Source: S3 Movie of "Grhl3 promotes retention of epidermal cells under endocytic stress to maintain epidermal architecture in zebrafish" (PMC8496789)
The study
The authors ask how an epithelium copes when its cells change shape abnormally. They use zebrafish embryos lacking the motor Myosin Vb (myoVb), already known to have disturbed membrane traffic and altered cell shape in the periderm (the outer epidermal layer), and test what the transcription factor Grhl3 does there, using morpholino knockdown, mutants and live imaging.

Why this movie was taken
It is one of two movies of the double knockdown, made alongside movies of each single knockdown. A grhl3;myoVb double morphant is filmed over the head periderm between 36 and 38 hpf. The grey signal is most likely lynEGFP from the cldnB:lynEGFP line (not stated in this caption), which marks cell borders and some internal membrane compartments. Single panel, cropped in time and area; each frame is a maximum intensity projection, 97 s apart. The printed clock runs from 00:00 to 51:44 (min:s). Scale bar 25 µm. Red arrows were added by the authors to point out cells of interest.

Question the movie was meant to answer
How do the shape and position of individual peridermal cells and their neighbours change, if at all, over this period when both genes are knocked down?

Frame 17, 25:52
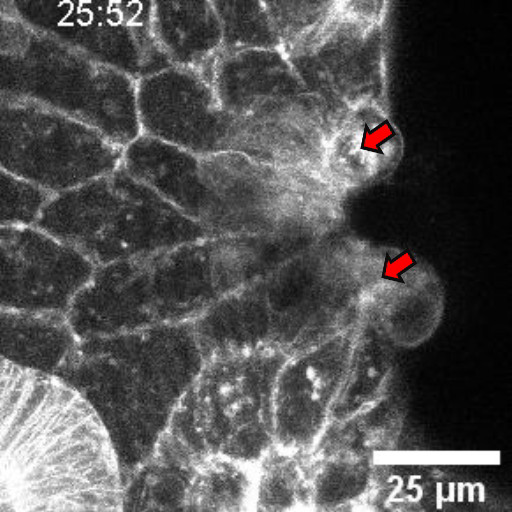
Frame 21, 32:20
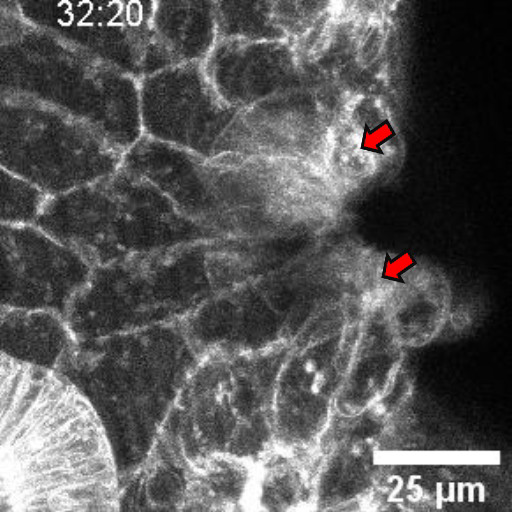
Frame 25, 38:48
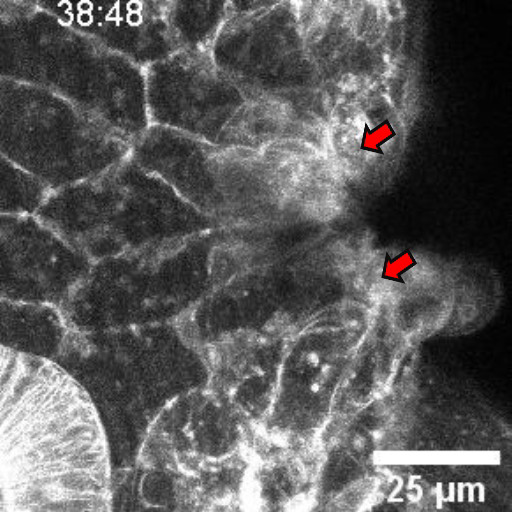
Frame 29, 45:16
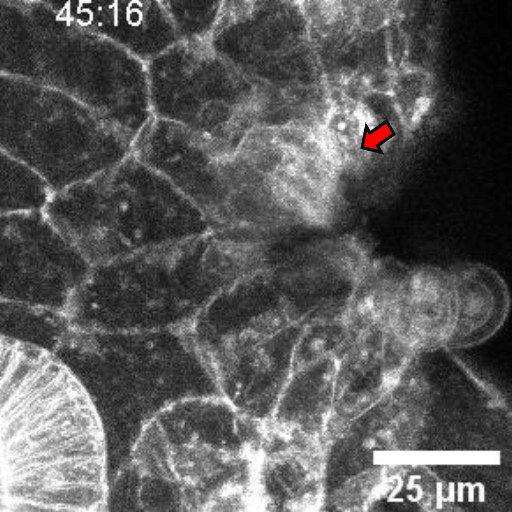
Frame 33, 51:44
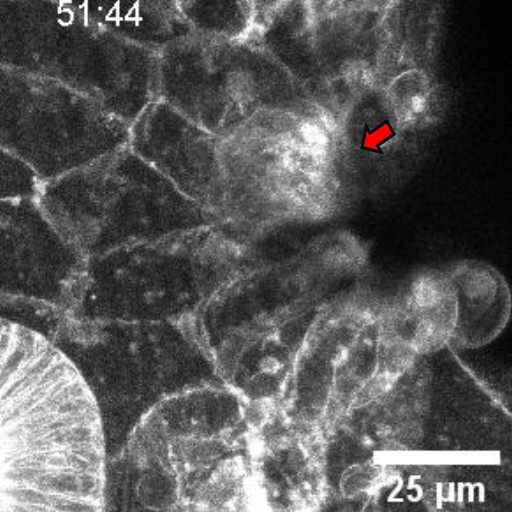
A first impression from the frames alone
The next cell inward takes on the dense, bright membrane state that the first lost cell had. After the upper body disappears, the cell behind it gathers into a rounded mass with arcs and a bright outer patch by 48:30 to 51:44. This resembles the dense patch at 00:00 that was lost minutes later. Inference: failure may pass cell to cell, with each loss loading or unmasking the next cell, and the dense patch may predict the next departure. The movie ends before that prediction can be tested.

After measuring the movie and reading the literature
Already-bright cell exposed when its neighbour is lost
In fish skin that is shedding cells, one cell left behind when its neighbour goes looks newly bright, but its centre was already about as bright for the previous half hour; only a small rim patch brightens at the very end.

Periderm cells lacking both Grhl3 and Myosin Vb round up and leave the head surface. The first reader proposed that, once the upper rounded body had gone, the cell behind it took on the bright dense state of the first lost patch, so that failure might pass from cell to cell. This concerns one cell in one movie. Its fate is not filmed and there are no z-slices, so prediction and depth cannot be tested here.

The loss itself is clear: signal where the upper body sat drops from 2.63 to 1.58 times quiet tissue between 45:16 and 46:53. The cell behind then shows a rounded outline and a bright outer patch. But its core was already bright. It is 2.27-2.57 in frames 9-25 and 2.34-2.48 in frames 26-33 in a fixed box, and 2.41-2.64 through frame 32 when followed. Its surroundings change: signal just outside falls from 1.27 to 0.72, and a bright streak already marked the shared boundary. Against this reading, the edge rises 14-24% in frames 30-33, the followed core reaches 2.75 and the very bright area reaches 1353 px in frame 33. I therefore give unmasking about 70%, not certainty.

The likeness to 00:00 is loose. That patch was far larger (4558 px). Its lower part went within minutes, but its upper part appears to have become the body that stayed 45 minutes.

Other movies are mixed. In S2, two of four scored departing cells brighten before leaving (0.95 to 1.53; 1.18 to 2.06), although contraction may add to this. A third is lost without clear brightening and a fourth is unclear. Bright cells stay for 68 min in S8 (cell type uncertain), to 153 min in S4 and for hours in S1. The last two are myoVb-only, where the authors expect retention. Brightness is thus neither necessary nor sufficient in what I counted.

The paper already gives the central idea: neighbours round up and are extruded in a cascade, in this movie's own caption and, with 'might', in the Results. It also shows rounding before extrusion and rosettes as marks of extrusion. Fig 4 and Fig 7 do not measure the next cell. A spreading apical-extrusion cascade is known in Drosophila EGFR mutants.

Conclusion: the late patch is seen; its acquisition is mostly unmasking (inference); the cascade belongs to the source paper. Mechanism, and brightening as a forerunner of loss, are untested.

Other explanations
1. True late condensation of the next cell, a first step of its extrusion (about 20%). For: late edge and core rise; in S2 a left neighbour rises from 0.95 to 1.53 (16:10 to 21:01) and fades as it goes, and a lower-right cell rises from 1.18 (frame 9) to 2.06 (frame 13) before going. Against: in S3 the core is flat until the last frame; the fate is not seen. The S2 discs have a fixed radius and hand-placed centres, so the rim of a shrinking cell enters them; part of the rise may be contraction.
2. Projection, tilt or focus change alone (about 10%). For: maximum projection, moving margin, low haze in the upper right rising from 3 to 28 grey levels. Against: reference and lens signals steady; the loss is a discrete step.
3. A deeper cell exposed: not excluded without z-slices; it would be a form of unmasking. Against: fan and oval outline are followed by eye from frame 4.
4. Brightness as a general sign of the next departure: not supported. In S2 the central cell was lost without clear brightening (0.7-1.0 in frames 1-17, then 0.73, 0.57, 0.18) and the small top rounded cell is equivocal (0.85 to 1.20, then 0.9). In S8 one compact bright cell or pair stays 68 min (similar cell in the control panel of S3D Fig, a check, so perhaps another type). In S4 bright cells remain to 153 min and in S1 for over 5 h.

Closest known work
PMC8496789 (source; opened in passages, seven figures): same movie and same conclusion that neighbours round up and extrude in a cascade; it uses shape, not brightness.
PMC10108703 (opened in passages): in Drosophila EGFR mutants sporadic apical extrusion starts a cascade of extrusion of apoptotic and non-apoptotic cells, and disintegration spreads from laser wounds. Same kind of spreading loss; different animal, gene and marker.
PMC8789724 and PMC4169241 (openings of abstracts only): mechanical communication around dying cells; myoVb and periderm cell size.
Left as new: only the untested idea that whole-cell lynEGFP brightening precedes loss, seen in 2 of 4 scored S2 cells.

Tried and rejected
The fixed-box mean over the whole fan mixed movement and fading; replaced by reference-normalised boxes, discs, threshold areas and a followed core. Before frame 9 the follower moves less than the tissue, so those values are not used for identity. Global drift (up to about 60 px in x) was computed but not applied, because the margin patch stays nearly fixed while left tissue moves. Segmentation of the S3 cell was not attempted: its outline is unclear in projection. A first count of one brightening S2 cell was widened to four scored losses, which added one case for and one against. Literature on paired shedding gave nothing closer.

